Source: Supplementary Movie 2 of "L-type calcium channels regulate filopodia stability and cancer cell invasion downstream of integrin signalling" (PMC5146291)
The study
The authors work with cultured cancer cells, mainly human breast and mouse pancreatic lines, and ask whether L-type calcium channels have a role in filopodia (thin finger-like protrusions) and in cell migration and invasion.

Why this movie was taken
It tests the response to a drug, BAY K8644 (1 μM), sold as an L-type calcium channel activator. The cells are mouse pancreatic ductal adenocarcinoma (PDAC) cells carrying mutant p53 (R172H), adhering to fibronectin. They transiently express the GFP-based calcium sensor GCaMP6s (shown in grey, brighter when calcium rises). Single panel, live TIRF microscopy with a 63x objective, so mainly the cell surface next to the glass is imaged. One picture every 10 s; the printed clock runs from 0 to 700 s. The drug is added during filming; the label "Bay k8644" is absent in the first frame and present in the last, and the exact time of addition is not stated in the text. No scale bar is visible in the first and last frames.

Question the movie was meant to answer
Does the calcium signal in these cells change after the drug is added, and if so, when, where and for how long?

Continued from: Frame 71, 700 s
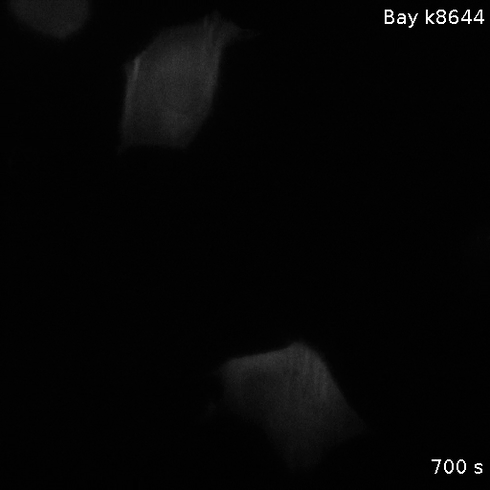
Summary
The cells keep cytosolic calcium low by pumping it out and into stores, so brief channel opening or store release can raise it sharply until pumps clear it. Before the drug label (200 s), the middle cell had a weak local event on one flank (110–120 s), and the fourth cell rose more than tenfold from its upper margin (160–180 s), then partly cleared. Afterwards the fourth cell rose again at 220 s, held to about 270 s and was near rest by 310 s. The first cell spiked at 230–240 s, about sevenfold, and at about half that brightness at 310–320 s, followed by much smaller rises, clearest at 380 and 430 s. The middle cell rose from 240 s, peaked at 260 s and cleared by 280 s, with a stronger flank event at 360 s. The lower cell rose from 260 s, peaked at 290 s and cleared over more than a minute. The fourth cell fired once more at 620–650 s.

The lower cell's tapering protrusion shrank, clearly after about 330 s, and was almost gone by 700 s.

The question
The movie answers when and for how long clearly for three cells. Their large calcium rises began 30–60 s after the label and lasted about 20–40 s in the first two cells and over a minute in the lower one. Frames at 240–300 s show this; by 370 s the signal is near resting dimness. The fourth cell's longer elevation began before the label, so only its second climb at 220 s could be a response. The rises filled the visible footprints, except for the local flank events, but entry sites cannot be resolved at 10 s sampling.

The cause is answered only partly. The large spikes cluster after the drug, and in the companion movie of MDA-MB-231 cells three cells that were steady for 190 s also spiked one after another, 40–90 s after the label. But pre-drug activity in two of four cells, a short baseline, handling at addition (the focus steps at 190 s here, and the signal steps at 200 s in the companion movie) and no vehicle, blocker or calcium-free control for the addition leave L-type channel involvement unproven.

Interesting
The fourth cell rises from the same margin before the drug and 400 s after it, and the middle cell's flank is active both at 120 s and, more strongly, at 360 s. The drug may amplify sites that already fire, though four cells cannot show this. A longer baseline, with vehicle and then BAY K8644 added to the same cells, with and without nifedipine, would test it.

The first cell's rises shrink: large at 240 and 310 s, small at 380 and 430 s, at intervals of 50–70 s. This could be store depletion or channel inactivation; I am fairly sure the small rises are real, because the neighbours stay level, but unsure of the cause. Blocking SERCA or removing external calcium between spikes would separate these.

The lower cell clears calcium more slowly than the middle cell, and its tapering protrusion later shrinks. Weaker pumping or lingering entry could explain the first. Calcium-dependent calpain or myosin activity could explain the second, but thinning or lifting from the glass is equally possible. PMCA or SERCA inhibition, and paxillin and membrane markers with calpain or myosin inhibitors, would distinguish these.

The middle cell's thin process was already there at 260 s, and by 700 s the corner has broadened along its base, as if the protrusion followed it. An actin marker would show whether it is a filopodium.

